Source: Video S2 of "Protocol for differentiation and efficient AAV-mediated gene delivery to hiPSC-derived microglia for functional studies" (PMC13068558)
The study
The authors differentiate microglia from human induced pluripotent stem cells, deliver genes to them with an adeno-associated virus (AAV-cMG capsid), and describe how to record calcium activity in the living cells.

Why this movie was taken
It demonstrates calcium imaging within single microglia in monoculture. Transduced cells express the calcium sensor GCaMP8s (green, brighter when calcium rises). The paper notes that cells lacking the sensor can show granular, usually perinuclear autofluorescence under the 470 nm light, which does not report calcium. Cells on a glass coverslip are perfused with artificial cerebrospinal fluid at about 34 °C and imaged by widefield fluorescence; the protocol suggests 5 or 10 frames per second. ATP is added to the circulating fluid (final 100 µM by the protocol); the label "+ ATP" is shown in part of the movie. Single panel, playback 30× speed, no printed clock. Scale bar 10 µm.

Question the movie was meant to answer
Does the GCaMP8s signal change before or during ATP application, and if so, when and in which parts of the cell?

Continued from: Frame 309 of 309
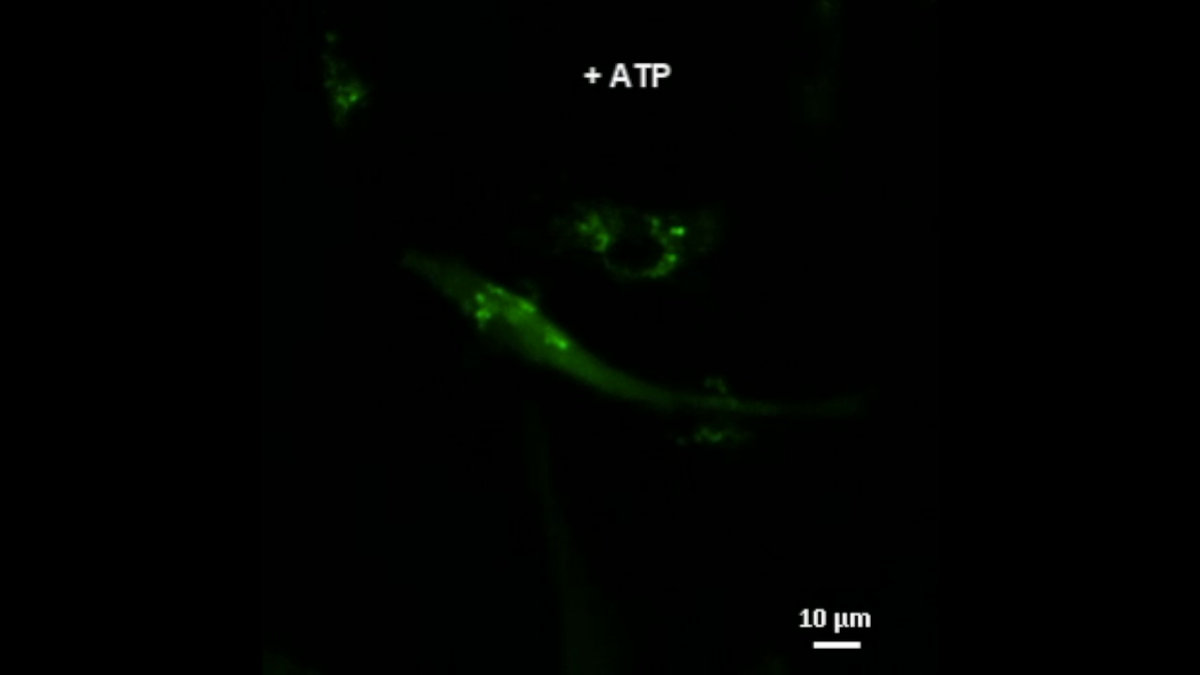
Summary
Microglia sense ATP through P2X channels, which admit calcium, and P2Y receptors, which can trigger store release. Pumps then clear the calcium. Times are given as frames because the movie has no clock.

Before the "+ ATP" label (frame 115), the smooth half of the sensor-filled microglia was quiet, but its process tip gave a long local rise from about frame 20 and a brief one near frames 81–86, and the mid-process flickered near frame 101. At frames 111–113 the granule-rich half stepped up by about a quarter to a third and stayed up. The main response began at the tapered end near frame 131 and moved along the cell as a front: the thick middle reached half of its rise near frame 140, the root near 143, the near process near 145–148 and the tip near 157, about 109 µm in about 25 frames. Signal rose roughly two- to threefold along most of the cell. The granule-rich half peaked first (138–139) and was back at its pre-ATP level near frame 203; the smooth half followed near frame 218. The signal then fell below its start everywhere and levelled off after about frame 250, with one last local transient in the mid-process at frames 290–292.

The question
The GCaMP8s signal changes both before and during ATP. Before it, changes are local: tip, mid-process and, just ahead of the label, the granule-rich half. The tip's outline and position stay the same during its transients, so calcium is the likeliest cause. The body step could be spontaneous, or the label could be a few frames late.

During ATP the whole cell responds, in order from the tapered end to the far tip. Both halves of the body respond strongly; the smooth half looks stronger mainly because it is brighter to begin with. The tip's ATP peak is below its spontaneous peak. One cell, with no mock addition or receptor blockers, does not prove that ATP caused the wave or show the calcium source. Display saturation hides the true peak in the thick middle.

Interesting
First, calcium travels along the cell as a front and crosses the border between the two halves without stopping. I am confident of the order, and moderately confident that this is one cell with relayed store release. Sequential arrival of ATP along the membrane is an alternative. Calcium-free medium, IP3-receptor block and brief ATP puffs at either end would separate these; membrane dye would confirm the cell count.

Second, the process shows local transients before ATP and again at frames 290–292. In mouse brain slices, microglial processes are about five times more often spontaneously active than somata (PMC10791787). A calcium-insensitive red protein would exclude small shape changes, and long recordings without ATP would give their rate.

Third, the cytosolic signal ends at about one-third to two-thirds of its pre-ATP level, depending on the region. Granules fade by about 30% from the start of the movie, but the thick middle lost almost nothing before ATP, so resting-rate bleaching does not explain it, and unchanged granule sharpness argues against defocus. The faint cell, which never brightened, also loses about 45%, mostly between the label and about frame 195. Lower resting calcium, acid quenching of the sensor, thinning, or, in the responding cell, bleaching while bright could contribute. I am sure of the dimming and unsure of the cause. Mock-perfused cells under the same light, a red volume marker, a pH sensor, and ionomycin with high calcium and then EGTA would separate these.

